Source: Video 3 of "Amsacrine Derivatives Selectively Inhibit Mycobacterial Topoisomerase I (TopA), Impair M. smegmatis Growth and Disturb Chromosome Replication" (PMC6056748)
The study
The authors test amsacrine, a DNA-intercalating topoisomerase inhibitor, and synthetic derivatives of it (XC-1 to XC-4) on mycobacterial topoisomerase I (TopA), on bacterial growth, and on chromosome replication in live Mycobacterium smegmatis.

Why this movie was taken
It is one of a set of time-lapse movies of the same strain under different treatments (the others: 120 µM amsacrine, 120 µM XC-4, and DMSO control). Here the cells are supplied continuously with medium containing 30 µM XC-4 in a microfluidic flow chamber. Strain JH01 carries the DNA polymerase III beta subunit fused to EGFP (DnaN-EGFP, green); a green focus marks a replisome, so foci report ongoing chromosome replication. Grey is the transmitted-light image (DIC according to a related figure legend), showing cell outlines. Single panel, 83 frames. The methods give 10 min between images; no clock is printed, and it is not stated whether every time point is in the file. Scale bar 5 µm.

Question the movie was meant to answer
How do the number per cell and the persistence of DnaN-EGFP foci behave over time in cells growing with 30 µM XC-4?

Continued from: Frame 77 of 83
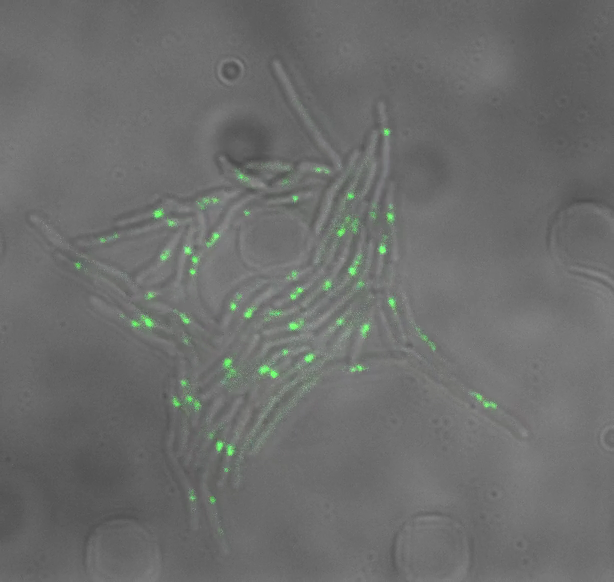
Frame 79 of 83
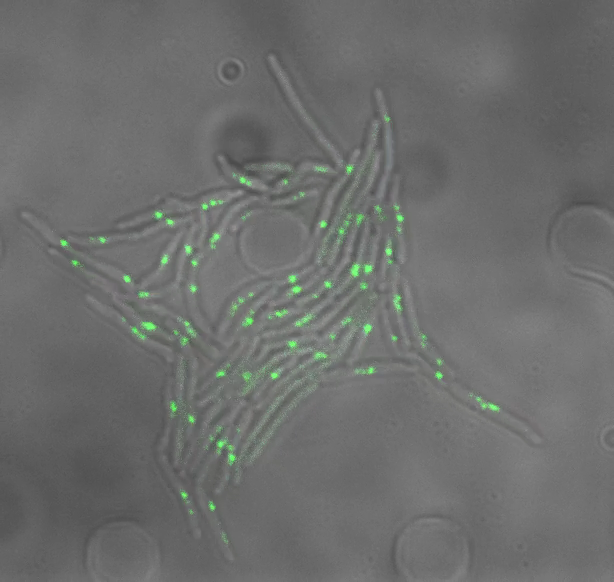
Several cells start new rounds in 30 µM XC-4 as a neighbour ends one. The outermost upper-left cell, whose DnaN-EGFP had just dispersed, assembles two widely spaced foci in the latest image, after a pause of only about 20 to 30 minutes (at 10 min per image). The rod along the pillar's right side does the same, one focus toward each end. Both suggest initiation on two segregated chromosomes, though the upper-left pole is crowded and none has yet been shown to persist.

In the far-right rod, the inner half gains a focus while the outer half keeps its cluster, so sisters again lag.

In the lower-left bundle, one rod exchanges its foci for diffuse signal while foci beside it remain, as termination predicts. Below the pillar, a weak spot condenses and stays bright.

The single foci I flagged beside the pillar have dimmed or spread into weak rows without disappearing, so they may be early replisomes whose forks are moving apart. The isolated upper rod still lengthens without foci, and the long lower rods stay paused.

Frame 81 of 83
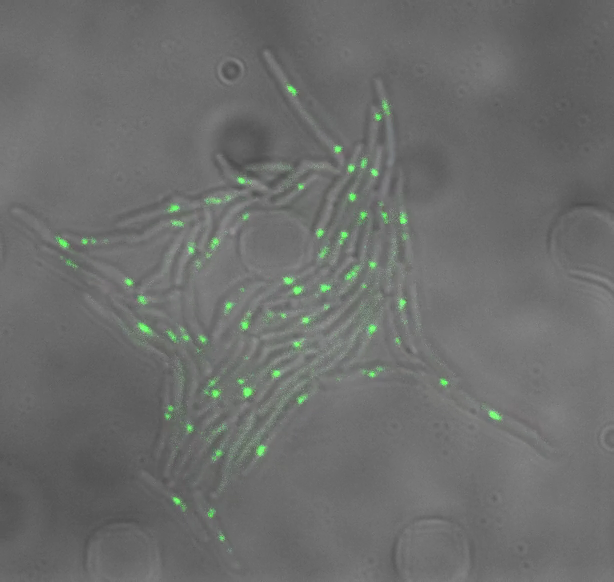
Replication restarts in several paused rods, so 30 µM XC-4 still permits initiation this late in the record. The isolated upper rod, which kept lengthening without foci for roughly 50 minutes (at 10 min per image), assembles two well-separated DnaN-EGFP foci in one image, and both persist. The outermost long lower rod does the same, its weaker focus brightening in the next image, while its inner neighbour stays diffuse. Both starts fit two segregated chromosomes. The paired foci noted earlier in the outermost upper-left cell and along the pillar's right side also last, which supports initiation there. The single foci beside the pillar that had dimmed become compact again, so they look like genuine starts too.

Two rods left of the pillar lose foci, and the neighbour of the far-right rod becomes diffuse, as termination predicts. The far-right rod's outer row instead condenses into one bright focus, again showing that loosening is reversible.

In the lowest group, a rod's inner end swings away from the cell above while it keeps a focus, probably a V-snap during replication.

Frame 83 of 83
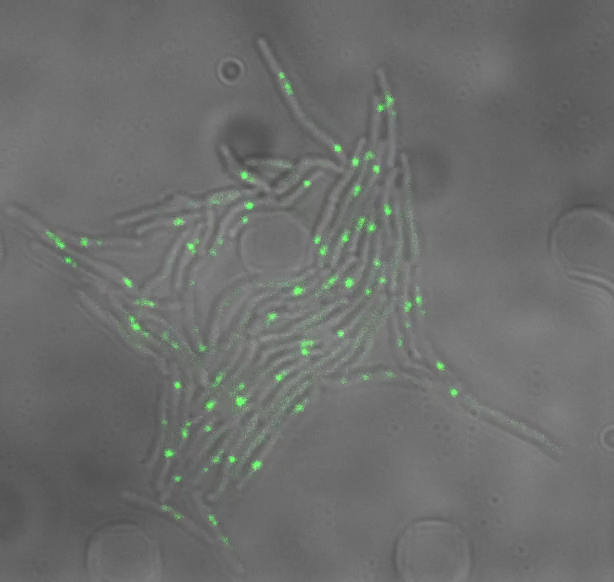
Replication rounds are still ending and progressing as the record closes, so 30 µM XC-4 never stops the colony over roughly 14 hours (if every image was kept). The curved rod just beneath the pillar keeps a focus in each half, then fills with dispersed DnaN-EGFP in the last image, as expected if two chromosomes finish nearly together. An upper-left rod does likewise. In the far-right rod, the outer half's bright focus disperses straight from its compact state, so loosening need not precede release; fork collapse could look the same.

The isolated upper rod keeps both new replisomes while its outer one opens into a pair and its tip advances, fitting fork separation during growth. A focus also appears among the paused inner lower rods, but nothing later can confirm it.

One cell never recovers: the upper rod's small daughter is still diffuse and about 3 µm long, roughly nine hours after it released its clamps. Its cause is unknown, but it shows that individual cells can arrest inside a growing colony.

Across the movie, foci cycle per cell, and the total rises with cell number. Subtler slowing or extra initiation by XC-4 cannot be read from these cells alone.

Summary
These *Mycobacterium smegmatis* cells replicate, elongate and divide throughout the record, about 14 hours at 10 min per image. DnaN, the sliding clamp, concentrates at active forks and disperses when it is released, so most cells alternate between foci and diffuse signal. A few rods at the start become a crowded microcolony whose outer tips are still advancing at the end.

Several rounds can be timed. The pillar cell assembles foci in both halves at about 5.7 h and disperses them at about 8.2 h, having already carried a round of about 140 min. The daughter that swings up beside the pillar, the far-right arm, the lower-left arms and the isolated upper rod give about 120 to 160 min. Most pauses that could be followed last about 10 to 60 min. Neighbours are out of step, and sisters often start or finish at different times.

Daughters part by abrupt V-snapping, often with foci already in both arms, so cells commonly start new rounds before separating. The exception is the upper rod's family: one daughter pauses for 4 to 5 h before resuming, and the other stays diffuse and small for about 9 h. No colony-wide arrest appears.

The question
In 30 µM XC-4, foci appear, persist and disappear in repeated cycles. Traceable rods usually carry none, one or two foci or close pairs, with transient rows of three or four. Total foci rise with cell number (about 10 in frame 1, 27 in frame 41, 83 in frame 81), without obvious accumulation per cell. Persistence is about 120 to 160 min (for example frames 11 to 23, 16 to 30, 35 to 49, 42 to 56 and 61 to 74).

In the DMSO movie, if its interval is the same, a few traceable rounds last about 110 to 150 min, pauses last up to about an hour, and rows of foci and lagging sisters also occur. These features are therefore not specific to XC-4, and any lengthening of rounds is small. Focus number doubles in roughly 260 min here against roughly 150 min in DMSO, so the treated colony expands more slowly. No DMSO cell was seen to stay diffuse for hours. In 120 µM XC-4, several cells do so and grow little. The upper rod's family may therefore be a rare, milder form of that response.

The movie answers the question for early, isolated cells. Crowding, unresolved septa and focus drift prevent reliable per-cell counts after about frame 57, and there is one colony per condition.

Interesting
First, both daughters of the upper rod went diffuse and nearly stopped lengthening. The larger regained foci from about 9.8 h and later V-snapped; the smaller never did. They may be drug-sensitive or transiently dormant cells. I am fairly sure of the pauses, less sure that XC-4 caused them. Counting cells diffuse for over 2 h across doses and DMSO, with a viability dye, would test this.

Second, compact foci loosen into rows, and some rows condense again. This could be clamps left behind forks, separated sister forks or overlapping rounds. The reversibility is moderately certain, its cause uncertain, and DMSO cells show rows too. Imaging DnaN with a polymerase or SSB marker, plus an origin tag, would separate these.

Third, sister compartments often load or release DnaN at different times, sometimes before V-snapping. Unequal inheritance of poles or initiation factors could explain this. The asynchrony is likely, and it also appears in DMSO, so it is probably normal biology. Septum and origin markers with known pole age would show whether XC-4 widens the lag.

